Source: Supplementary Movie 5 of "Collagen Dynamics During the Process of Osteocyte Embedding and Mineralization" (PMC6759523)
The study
The authors culture primary calvarial (skull bone) cells from 7 to 8 day old transgenic mice in osteogenic medium, in which such cultures can form mineralized bone nodules, and film collagen assembly and osteocyte differentiation for up to two weeks.

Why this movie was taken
It is part of the basic description of collagen behaviour in these cultures; no treatments are compared. Left panel: type I collagen tagged with GFPtopaz, shown in grey (brighter means more GFP-collagen signal; gamma 0.5 applied, so brightness is not linear). Right panel: DIC, labelled as such, in the same culture. Widefield imaging, 20x objective, one image every 30 min, best focus chosen from 5 planes; stacks were aligned by translation to correct misaligned frames. Medium was refreshed every 48 h. The printed clock gives days of culture, 5.0 to 13.2; day 0 is confluence, when osteogenic medium was added. Scale bar 50 µm.

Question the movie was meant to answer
How do the collagen matrix and the cell layer behave over this period, and does this differ between parts of the field or between spatial scales?

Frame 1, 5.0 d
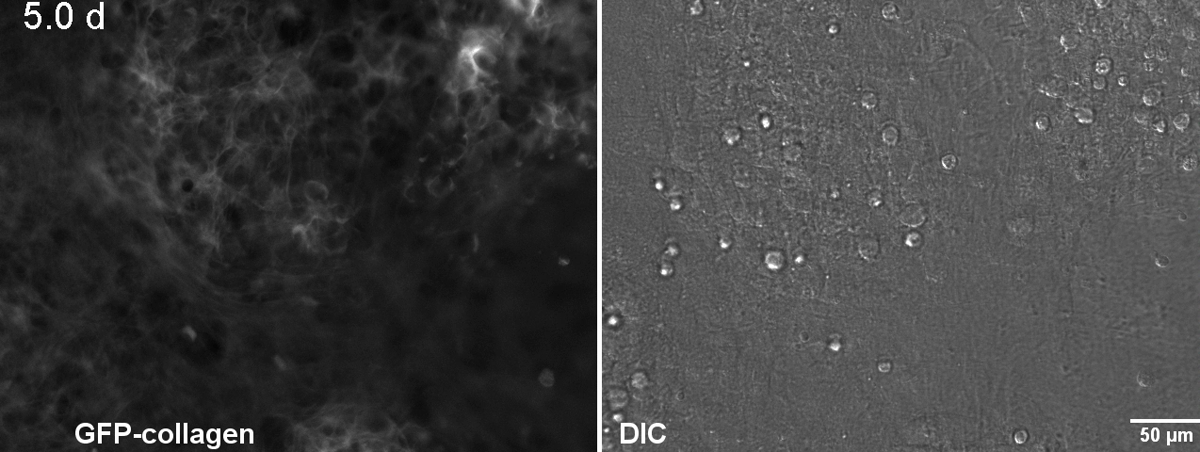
Osteoblast-lineage cells from mouse skull are building bone matrix in a crowded layer five days after confluence. From other work, osteoblasts secrete type I procollagen, which is trimmed and assembled into fibrils outside the cell. Cells pull on and remodel these fibrils, and ascorbate and phosphate in osteogenic medium support their deposition and mineralization. Some osteoblasts become surrounded by matrix and turn into osteocytes. GFPtopaz-collagen reports where tagged collagen accumulates, including any still inside cells, while DIC shows cell and matrix relief without identifying cell type. The film asks whether this matrix stays put once laid down or is moved and reshaped, and whether neighbouring areas behave alike.

Assembly is already under way but uneven. Separate collagen-rich patches hold a mesh of fine strands around dark, rounded gaps about the size of cells, which suggests that fibrils are being laid around cell bodies; a few curved strands nearly encircle such gaps. Between patches the signal is faint and diffuse, with some long, roughly parallel wisps. Rounded cells in DIC gather mainly over the collagen-rich areas, while the collagen-poor layer looks smoother. These could be loosely attached, dividing or dying cells. No mineral is evident, and one frame cannot show motion.

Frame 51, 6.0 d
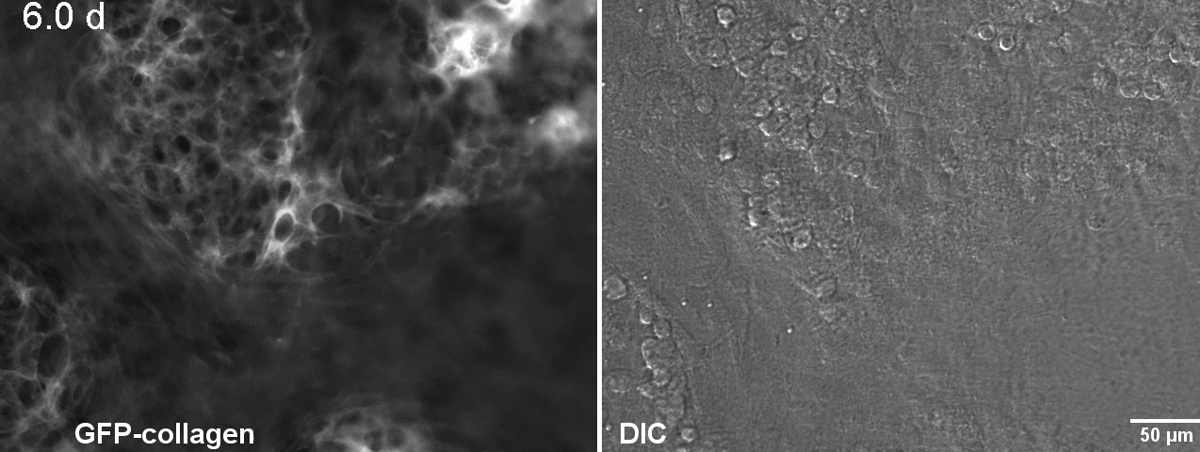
Over this day the osteoblasts turn loose, wispy collagen into a stronger network that encloses individual cells, mainly where matrix already existed. The large patch becomes a honeycomb of thick walls around cell-sized gaps, and a second mesh brightens near the lower left. The layer below the main patch stays collagen-poor, so the boundary sharpens, probably reflecting local differences in osteoblast maturity.

The patches do not stay fixed relative to one another. The main patch lengthens by about 10 µm toward the collagen-poor zone, the lower-left mesh comes roughly 10–20 µm closer to it, and the gap to the lowest mesh narrows by about 13 µm. Because the images were aligned only by translation, these changing distances show real tissue movement, probably driven by tension carried through the cell layer and its matrix.

One pocket at the patch edge forms by about 5.4 d and persists as its wall brightens, even while its edge of the patch moves; a neighbouring pocket takes shape near 5.9 d. Meanwhile, short scattered collagen pieces give way to strands linking this edge to the next patch. Continued secretion probably combines with cells pulling and bundling fibrils.

Many isolated round cells in DIC disappear early, suggesting loose cells, whereas rounded outlines now crowd the matrix patches. Enclosure alone does not show that these cells are osteocytes.

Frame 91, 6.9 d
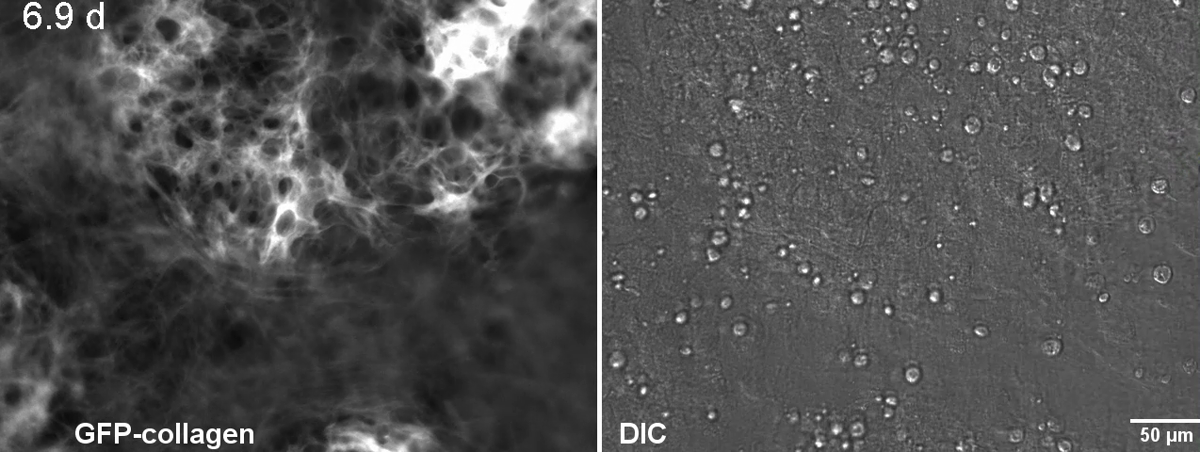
The osteoblasts now extend the network into the collagen-poor space between the main patch and its neighbour, while the older scaffold largely keeps its plan. Faint strands there multiply from about 6.2 d and join into a mesh around new cell-sized gaps by 6.6–6.9 d, and the neighbouring patch's edge thickens. From about 6.5 d strands also fan outward below the main patch, softening the boundary that had been sharpening. The patches still shift as units: the lower-left mesh, which had been approaching, now draws back by about 9 µm, so tissue tension seems to ease there.

Persistence differs even between adjacent pockets. The older one keeps its bright wall and shape, whereas the younger loses its curved strand by 6.2 d, then narrows as fibres gather around it. Cell traction on still-pliable fibrils, alongside new secretion, probably explains this, though turnover is possible.

Small, round, refractile bodies increase gradually in DIC after 6.5 d, then multiply abruptly in the last half hour, when they also appear across collagen-poor areas. So sudden a change is too fast for death or division across the layer; loose or dying cells were probably stirred up and redistributed, as a medium change would do, though none is marked.

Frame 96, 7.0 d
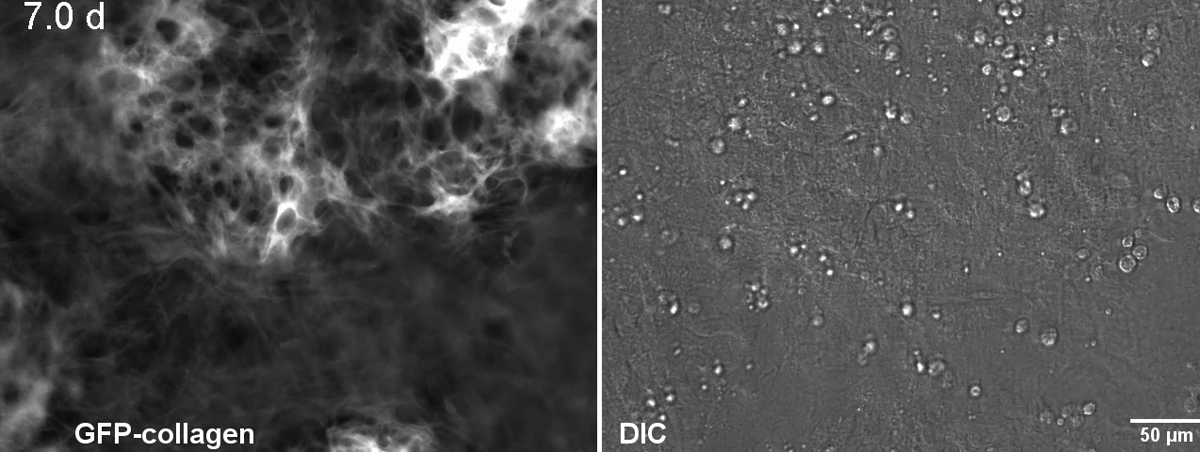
Loose cells are settling after a sudden redistribution while the established matrix beneath them holds: over these two and a half hours the honeycomb walls, the older bright-walled pocket and the ring-like mesh of the neighbouring patch keep their positions and nearly their shapes. Refractile bodies peak half an hour into the interval and then thin steadily, and they regroup between successive half-hour images while the collagen pockets beside them hold still. Most therefore sit loosely above the layer and are not the cells enclosed in the pockets. Mobility alone cannot tell whether they are living or dying.

Apparent collagen change is concentrated where the two patches meet. The loose strands fanning below the junction become fewer and more compact, while the thin link between the patches persists. Cells may pull these young fibrils together, but most of the change arrives within the first hour, together with an abrupt change in background haze and GFP-collagen brightness, so a new focal level is at least as likely. The interval is too short to judge net collagen gain.

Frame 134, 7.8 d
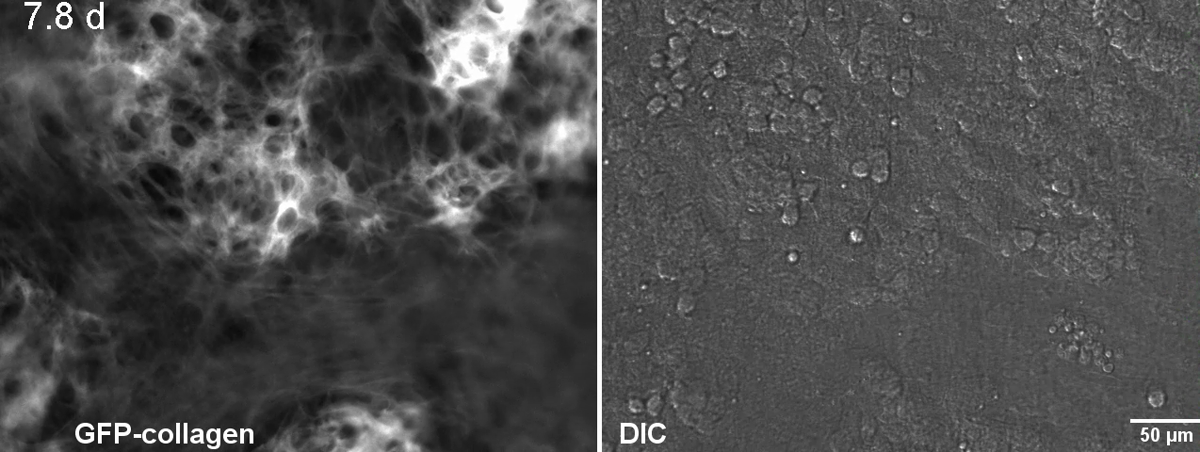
The osteoblasts are remodelling young matrix at the patch margins while whole patches move toward each other. The lowest mesh travels nearly 20 µm into the collagen-poor zone, toward the main patch, mostly between about 7.2 and 7.7 d. Its pattern of gaps moves with it, so this is displacement of existing matrix and not growth of its edge. The cell layer between the patches is probably contracting.

In the neighbouring patch, the open ring fills in between about 7.2 and 7.6 d: strands divide its interior into smaller compartments and the whole mesh tightens. Over the same period the thin looped fibres on its outer side fade, and fibres near the junction with the main patch gather into a compact tuft. Cells are probably bundling fibrils by traction as new collagen is added, though the loops could also have been degraded or left focus. The older bright-walled pocket persists and its distance to the neighbouring patch barely changes, so the movement is not shared by all patches.

In DIC, most loose round bodies are gone by 7.4 d, and rounded cell outlines reappear over the main patch as the patches approach, by rounding or a change of focus. A cluster of small bodies staying in the collagen-poor area may be a dying cell's fragments.

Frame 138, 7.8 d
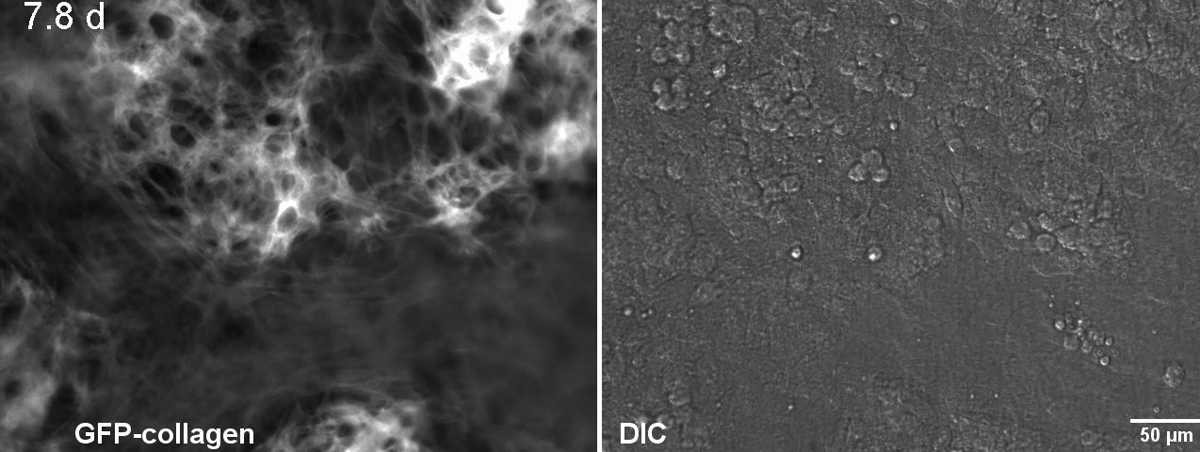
The matrix and the cells above it are working on different timescales. Over these two hours the collagen scaffold is almost unchanged: the honeycomb walls, the older bright-walled pocket and the compartments of the neighbouring mesh all keep their places, and changes in the thinnest strands at its lower margin are too slight to separate from focus. The lowest mesh still creeps about a micrometre toward the main patch, so the tissue-level approach has slowed.

The rounded cells do rearrange. Three touching cells over the main patch, one apart from a stacked pair, draw into a tight triangle. The number of cells does not change, so this is repacking on shifting contacts and not a division. One refractile body drifts nearly 20 µm while another close by barely moves, so the motion is individual rather than a shift of the whole layer. Rounded outlines also sharpen along the lower edge of the neighbouring patch, by regrouping or a change of focus. The cluster of small bodies in the collagen-poor area stays together, still compatible with remnants of a dying cell.

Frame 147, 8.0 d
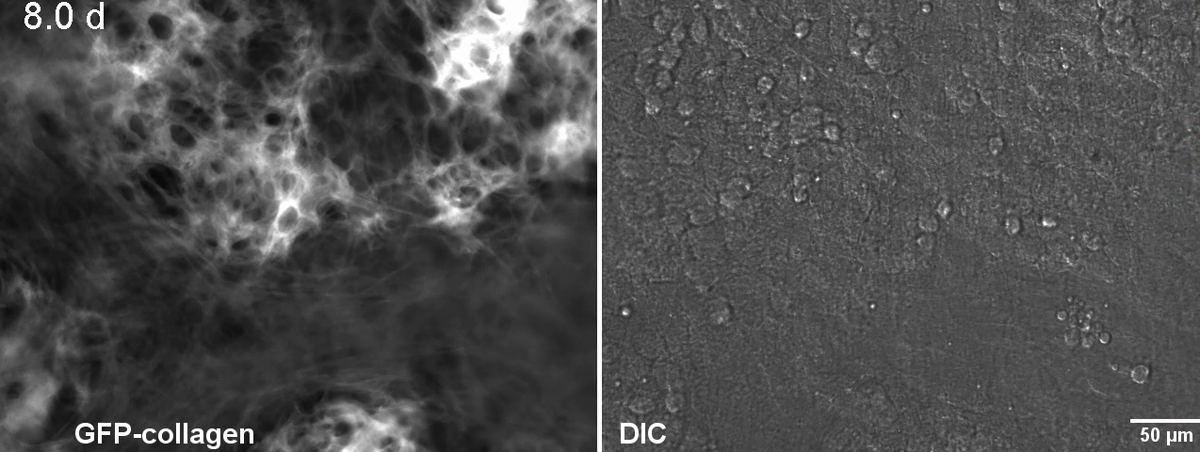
The collagen scaffold stays locked in place while the rounded cells above it disperse, so the two continue on separate timescales. Over about four hours the honeycomb walls, the bright-walled pocket and the lower-left mesh barely change; the neighbouring mesh also keeps its outline, with at most slight reshaping of a compartment. The lowest mesh moves less than 2 µm closer to the main patch, so their approach is coming to an end.

The trio over the main patch opens from a triangle into a row of three by about 7.9 d and has broken up by 8.0 d, as expected of loose, shifting contacts. The group at the lower edge of the neighbouring patch also thins to a few refractile cells, which regroup along the collagen-rich side of the boundary, perhaps because the cells or matrix there offer better attachment.

Beyond the boundary, a rounded cell travels roughly 25 µm toward the stationary cluster of small bodies and ends with a thin process on the side facing it. Active crawling is likely, though drift is possible. The cluster's fixed arrangement suggests adherent remnants.

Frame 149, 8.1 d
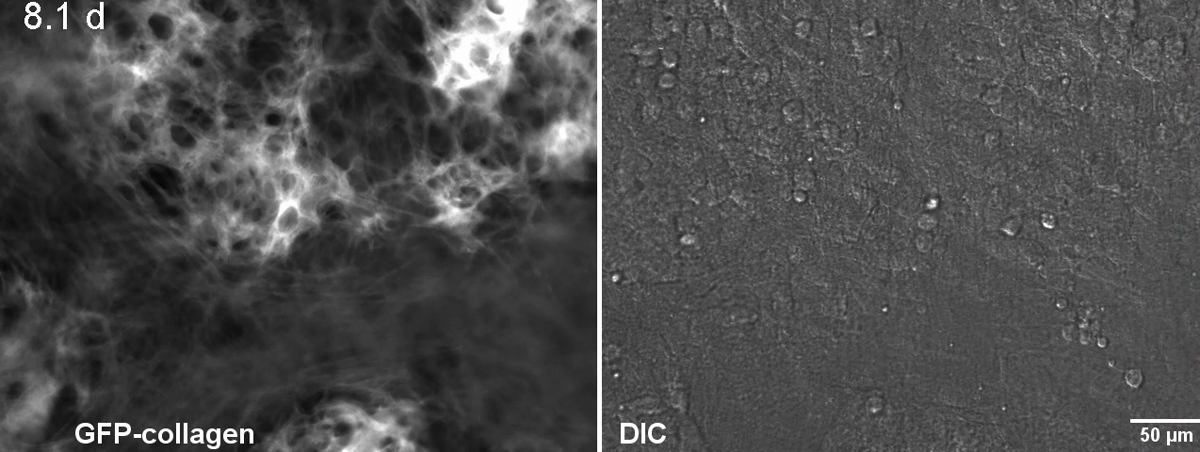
The collagen scaffold holds still through this hour. The honeycomb walls, the bright-walled pocket, the neighbouring mesh's compartments and the thin link between the patches all keep their places, so any traction or new deposition is too slow to register here.

The rounded cells keep shifting. At the boundary, one refractile cell closes on its neighbours to make a short row of three, while another moves nearly 10 µm away and then returns. Such back-and-forth motion suggests cells jostling on loose contacts rather than migrating along the collagen. Rounded outlines over the main patch thin out again, through dispersal or a change of focus, and one becomes distinct beside the lowest collagen mesh and stays there.

The cell beyond the small-body cluster has nearly stopped. Its apparent process has faded, leaving a separate speck that stays put, which weakens my case for active crawling: the process may have been a brief tether or nearby debris. The cluster remains anchored, though some of its bodies become less distinct.

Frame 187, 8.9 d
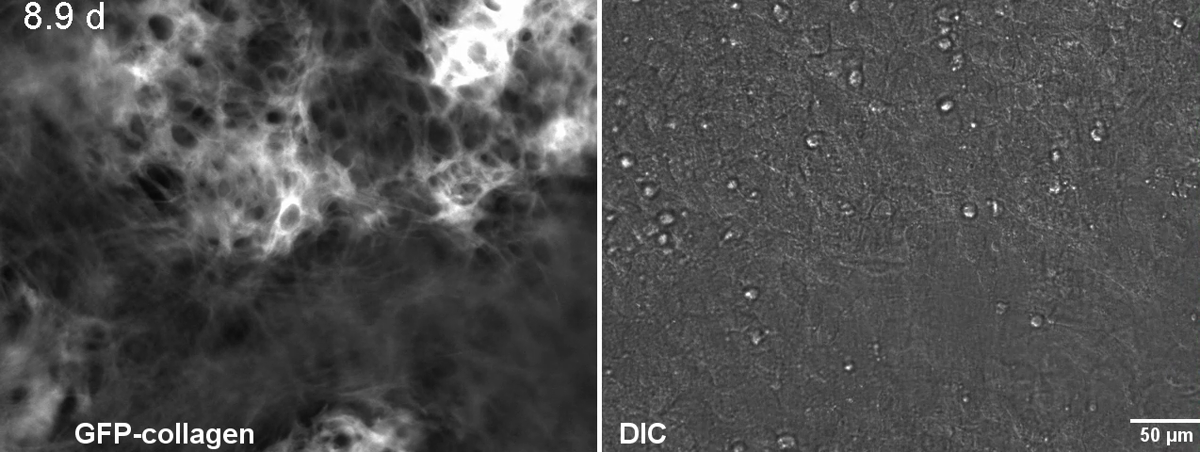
The osteoblasts leave the main scaffold in place for most of this day, but the collagen is not equally fixed everywhere. The bright-walled pocket and larger gaps of the main patch persist, while the small gaps beside the pocket blur as haze fills between them, perhaps from new collagen over or around the enclosed cells, though defocus would look similar. In the elongated dark gap nearby, strands rearrange into a clearer partition, consistent with local pulling or bundling. The lowest mesh draws back several micrometres from the collagen-poor zone while the main patch does not follow, suggesting that patches can move or contract independently.

In DIC, the small-body cluster has broken up by 8.3 d, so my description of it as firmly anchored was too strong. Refractile round bodies then multiply, mostly over the upper and left parts of the layer, and are most numerous near 8.7 d. Their positions keep changing, so they are probably loose or dying cells, not embedded ones.

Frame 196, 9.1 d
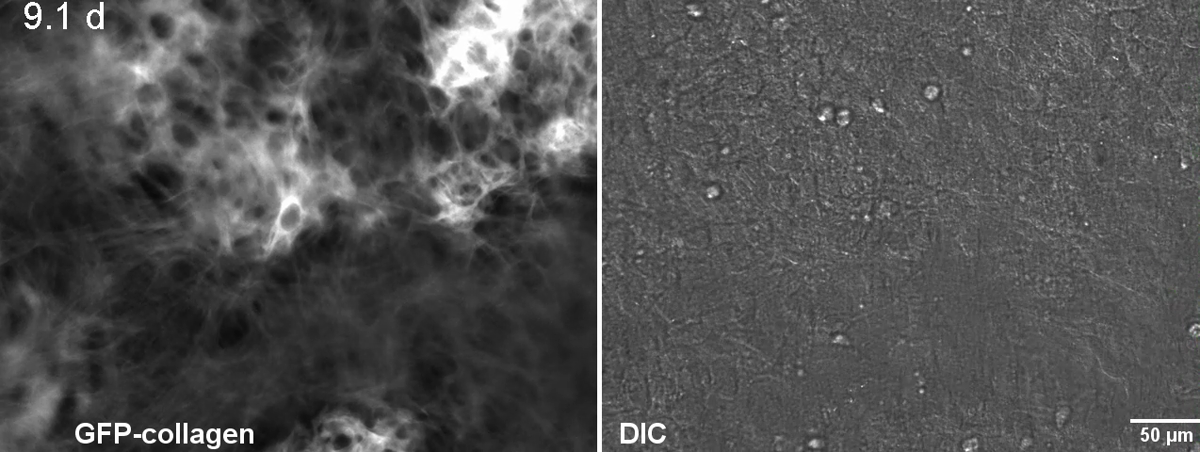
The culture shows the two timescales again: loose cells turn over within hours on a nearly fixed collagen scaffold. More than half of the refractile round bodies are lost or displaced in the first half-hour, too abruptly for gradual detachment. A medium change probably washed them away, since it comes about 48 hours after the abrupt influx near 6.9 d, which matches the culture's feeding interval, although the film does not mark one. The count of loose bodies therefore need not track cell death.

The survivors differ in attachment. One slender body over the main patch stays put after the reset, while a rounded cell in the collagen-poor zone travels over 20 µm in the remaining hours, by crawling or drift.

The bright-walled pocket and honeycomb gaps persist. Beside the pocket, haze further softens the small gaps while the pocket's wall stays crisp. Part of this softening comes within the first hour, with the reset itself, so a changed focal level contributes; it also continues a slower decline in contrast that could reflect collagen building up at another height. The fine tuft between the patches fades, by rearrangement or by leaving focus.

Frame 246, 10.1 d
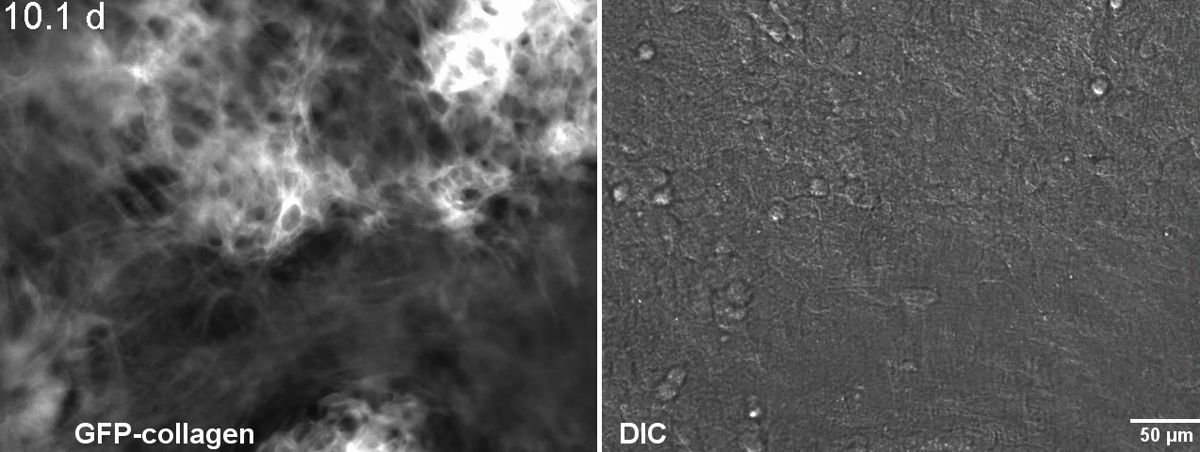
The cell layer draws the patches together again while the osteoblasts keep subdividing and veiling the scaffold's interior. The lowest mesh moves about 12 µm toward the main patch over this day and nearly stops by about 10.0 d, with its pattern intact, so existing matrix is carried along by tissue contraction. This reverses its retreat before 8.9 d. Within the main patch, landmarks keep their relative places.

The elongated gap in the main patch, split by little more than one clear strand at 9.1 d, is crossed by several parallel strands by about 9.6 d and remains that way. Cells probably bundle fibrils under directional tension there. Meanwhile haze fills some rounded gaps just above it even as these strands sharpen, which supports collagen building up at another height. The bright-walled pocket persists while its surroundings brighten. Just below it the collagen-poor border darkens, so the boundary sharpens again, perhaps because fibres are drawn into the patch.

In DIC, rounded cells become numerous by 9.4–9.6 d, mainly over collagen-rich areas, and form a cluster that largely disperses or fades after 9.9 d. Their rise accompanies the approach of the patches, so rounding under contraction is plausible, with focus possibly contributing. Division alone is unlikely to explain so fast a rise. The decline is gradual, unlike the abrupt washout near 8.9 d.

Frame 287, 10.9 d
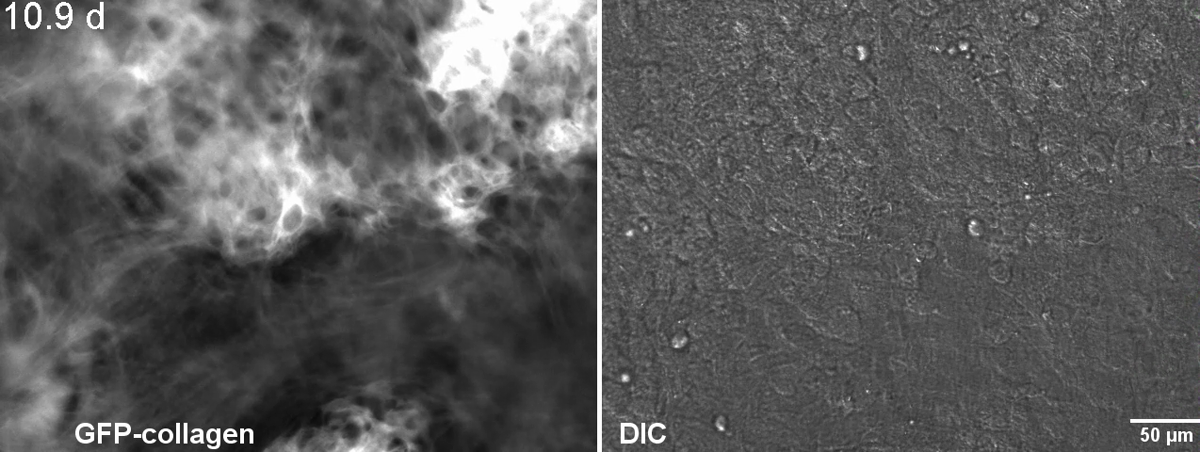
The osteoblasts keep filling in the scaffold's interior without moving its main walls, but the patches drift apart again: the lowest mesh retreats about 5 µm from the main patch as tension across the collagen-poor zone eases. The bright-walled pocket holds its place, while haze keeps softening the small gaps beside it. Above the elongated gap, strands divide a rounded opening from about 10.5 d and outline a small compartment, and a neighbouring opening gains a fine cross-strand by 10.8 d. Local secretion and bundling by cells probably drive this. The elongated gap's parallel strands stay clear until 10.8 d, then blur within hours while DIC relief sharpens, so a focus shift probably explains much of that late change.

Outside the scaffold, the thin curved fibres below the main patch fade and the dark border widens, through stretching of the layer, degradation or loss of focus. Young, sparse collagen again looks less persistent than thick walls.

The rounded-cell cluster is gone by 10.2 d. Near 10.5 d a granular, knobbly body resembles a dying cell. The coarser relief over collagen-rich areas by 10.9 d is not enough to show mineral.

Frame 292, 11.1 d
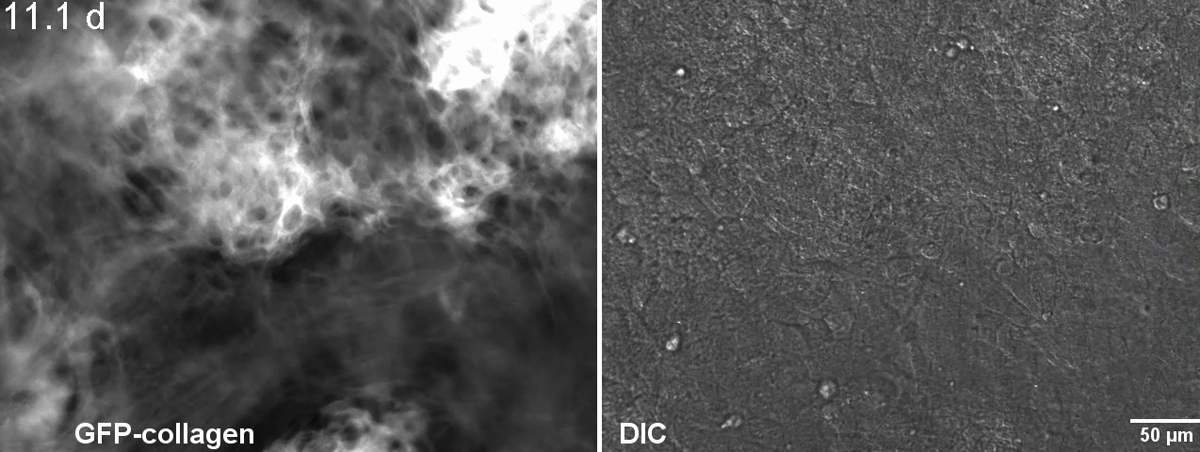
The collagen scaffold holds through these two and a half hours: the bright-walled pocket, the honeycomb gaps and the dark border below keep their shapes. A brief jump in GFP-collagen signal at about 11.0 d, close to 30%, reverses within half an hour, too fast for deposition and removal. It scales dense and sparse matrix by similar factors, so it probably reflects illumination or the fluorophore itself. The parallel strands in the elongated gap become clear again in that same image, which confirms that their late blurring was mainly optical and that the partition still exists.

The loose cells turn over abruptly in the first half-hour, then settle. Several refractile bodies vanish, including one over the main patch's upper area and one near the boundary. Others, such as the body in the lower left of the layer, hardly move, and a newcomer in the collagen-poor zone then wanders only about 10 µm. This reset follows those near 6.9 and 8.9 d at steps of about 48 hours, so medium changes are its likely cause. Mineral is still not evident.

